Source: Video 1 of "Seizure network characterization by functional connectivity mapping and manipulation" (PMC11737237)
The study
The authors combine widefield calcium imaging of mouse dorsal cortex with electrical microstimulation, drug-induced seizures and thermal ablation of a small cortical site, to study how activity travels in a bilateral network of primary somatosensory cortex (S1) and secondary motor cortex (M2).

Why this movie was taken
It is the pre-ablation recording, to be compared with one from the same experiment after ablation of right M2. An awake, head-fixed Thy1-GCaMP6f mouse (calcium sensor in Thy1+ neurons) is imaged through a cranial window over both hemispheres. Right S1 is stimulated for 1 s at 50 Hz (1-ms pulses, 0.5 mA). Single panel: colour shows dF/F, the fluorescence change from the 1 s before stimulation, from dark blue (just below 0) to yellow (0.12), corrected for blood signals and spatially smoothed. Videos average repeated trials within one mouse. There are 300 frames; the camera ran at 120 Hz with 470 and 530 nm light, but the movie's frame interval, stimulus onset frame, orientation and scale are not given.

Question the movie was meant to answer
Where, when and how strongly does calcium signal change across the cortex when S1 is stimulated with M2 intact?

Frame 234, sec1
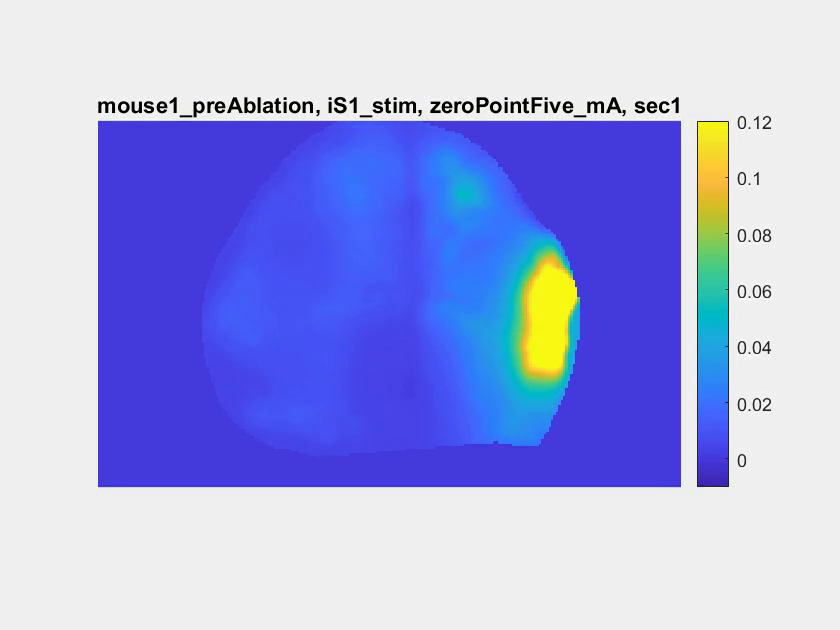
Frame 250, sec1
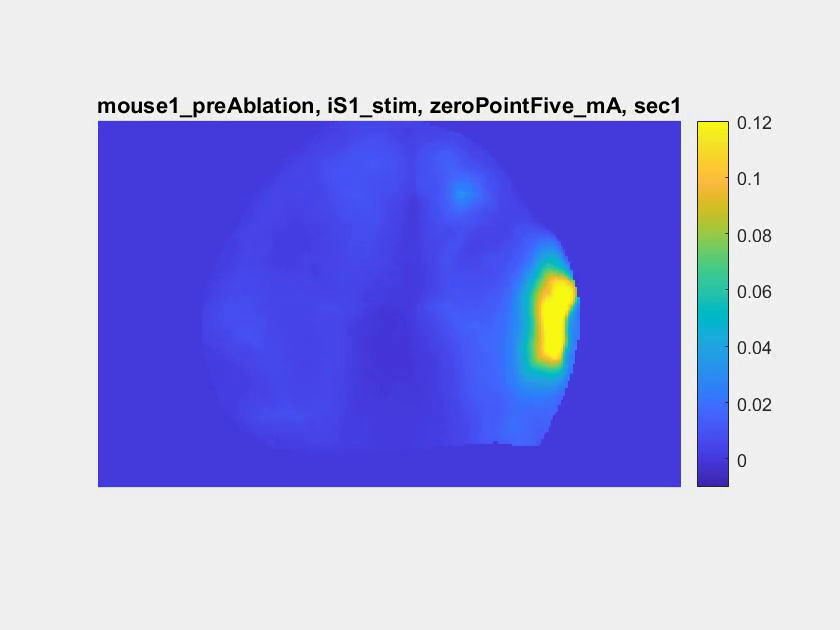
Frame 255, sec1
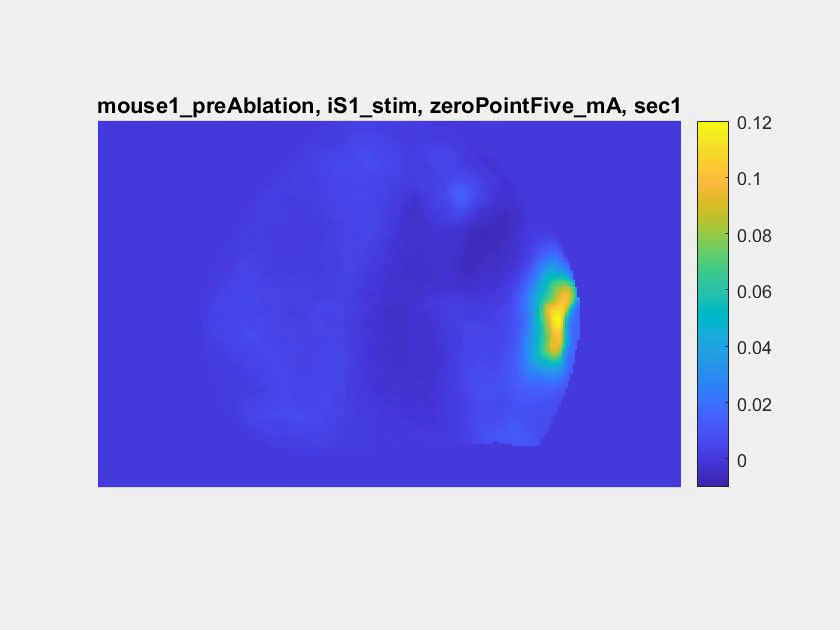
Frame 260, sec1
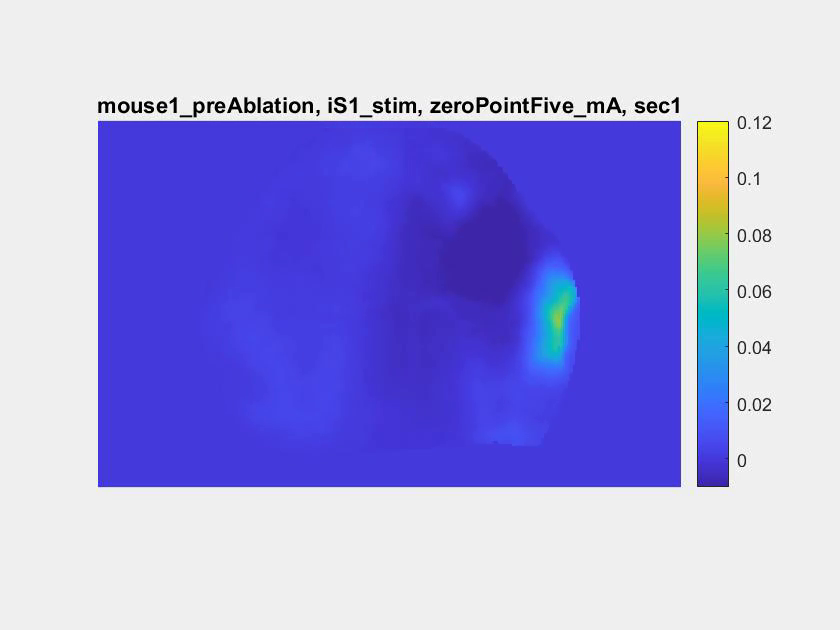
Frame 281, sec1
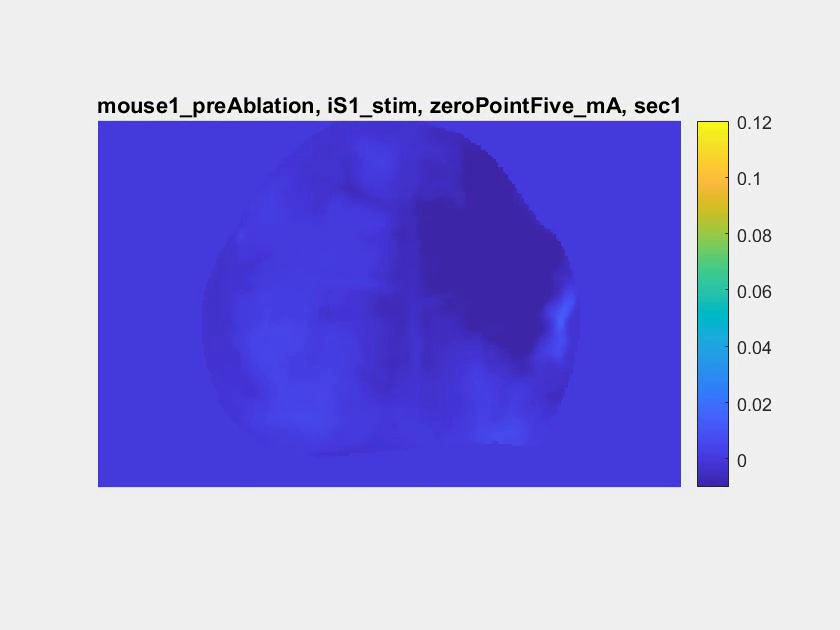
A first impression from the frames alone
A focal below-baseline trough opens beside S1 just as the drive probably ends. Seen: within a few frames of the steep drop near frame 249, a compact trough appears between two still-positive foci (S1 and right M2). It reaches the display floor (about -0.01) by about frame 260 and has no left counterpart of similar depth. Its timing and position tie it to the stimulation. Inference: an inhibitory surround or loss of recurrent excitation could be exposed when drive stops. The alternative is a local blood-volume increase that began during the train and is unmasked as calcium clears. The trough lies beside the two peaks, not on them, which neither simple calcium clearance nor a purely shared arousal change explains.

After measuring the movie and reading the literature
Brain signal dips below baseline after cortical stimulation
In one trial-averaged movie of one mouse, the calcium signal in a patch between the stimulated touch cortex and the frontal motor area falls below its starting level around the end of the pulse train and the dip then spreads over much of that hemisphere; its cause, nerve-cell depression or leftover blood signal, cannot be told from the movie.

What the movie cannot test comes first: it has no separate 470 and 530 nm traces, no GFP control, no spikes, no single trials and one mouse. Cause is therefore inferred.

The dark patch is real in the pixels. Read through the movie's own colour scale, cortex between stimulated S1 and right M2 rises to +4.4%, crosses zero at frame 254 and reaches the display floor (about -0.9%) by about 259, while S1 and right M2 are still positive and the left mirror site stays at or just above baseline. The right-left difference, -0.98% at frame 258, exceeds anything in the pre-stimulus frames. Motion and repeated frames do not explain it. It is a single movie.

Does it open as the drive ends? Partly. Its steepest fall, frame 249, is shared with M2 and the S1 flank and fits the end of a 1-s train (inferred). Ranked among 1666 right-hemisphere pixels, the patch had a lowish level before offset (30th percentile), fell by a middling amount (64th), yet fell more than that level predicts (95th). Over the hemisphere, zero-crossing order follows pre-offset level (rho 0.57), not drop (0.00). So an undershoot is exposed where positive signal is weak, and some local offset-linked fall adds to it. I first concluded that the deficit was mostly built during the train; only 1 of 7 usable reference regions, right M2, supports that (80% before offset; the other six range from -18% to 48%). That claim is withdrawn.

The patch is not a lasting island. Area at the floor grows to 2729 of 6342 pixels by frame 300, with no recovery. A hemisphere-wide undershoot, vascular, neuronal or both, is the simplest account. The paper divides by 530 nm light low-passed at 2 Hz, and blood signals in GFP mice can rival sensor signals. Against a purely vascular cause, microstimulation in Thy1-GCaMP6s mice gives below-baseline calcium, in 5 of 8 animals, which survives blood correction and emerges distally while the centre stays active. That is the nearest precedent; what remains new is an earlier dip after a shorter train, between S1 and M2.

The post-ablation movie has no below-baseline trough (0 of 1), though a right-left deficit of similar size (-0.85%) appears; drift and growing vessel texture make this weak.

All eight source figures were viewed. Fig. 6c plots right M2 ending below its start before ablation; the text does not discuss it and the patch is not plotted. Overall: a modest new case of a known undershoot. Raw two-colour traces from the patch would decide its origin.

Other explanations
1. Local offset-linked suppression (inhibition, or loss of recurrent drive) as main cause, about 0.2. For: steep fall at 249; drop beyond prediction +0.0034 to +0.0049, 89th-95th percentile; absent on the left; 6 of 7 templates put most of the deficit after ~245. Against: the excess is modest and not unique (5-11% of right pixels rank higher); M2 and flank fall at the same frame; the dip spreads and does not recover in the last ~0.7 s.
2. Local blood artefact alone (e.g. one arteriole), about 0.06. For: 530 nm correction low-passed at 2 Hz; a line at ~11-12 Hz, plausibly heartbeat, survives; GFP mice show comparable, regionally varied blood signals. Against: smooth patch; the heartbeat-band residual is broad.
3. Motion, bleaching, frame or codec artefact, about 0.02. Against: flat texture, no duplicate frames, stable frames 1-180.
4. Global arousal change, about 0.02. Against: one-sided.

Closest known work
PMC11002944 (opened): Suematsu et al. 2024, Thy1-GCaMP6s mice, widefield, microstimulation trains in visual cortex. Calcium falls below baseline after activation in 5 of 8 mice, emerging distally while the centre is still active, 300-1000 um from the site, still above zero after blood correction; oxyhaemoglobin stays raised. Same: train then undershoot, distal before centre, small relative to activation. Differs: 10-s trains, dip ~5 s after offset lasting tens of seconds, local field. Left as new: an earlier dip (within ~0.2 s of the fall) after a 1-s train, in motor-side cortex between S1 and a still-positive M2, in one mouse. PMC12119086 (opened): GFP signals from blood occlusion comparable to sensor signals, regionally uneven; no microstimulation. PMC10135083 (not opened, search abstract): primate single pulses, excitation then inhibition up to 150 ms.

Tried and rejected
The claim that the deficit was largely built during the train: rejected as stated, 1 of 7 templates supports it. The claim that the offset drop is smallest at the trough: true only along one S1-M2 line, false over the hemisphere (64th percentile). Exponential-asymptote fit: trough -0.011 to -0.026 depending on the assumed decay constant, not used. Heartbeat-band map: broad, does not single out the trough. Saturated S1 as template: clipped until about frame 240. Post-ablation movie as clean control after frame 265: vessel texture grows.

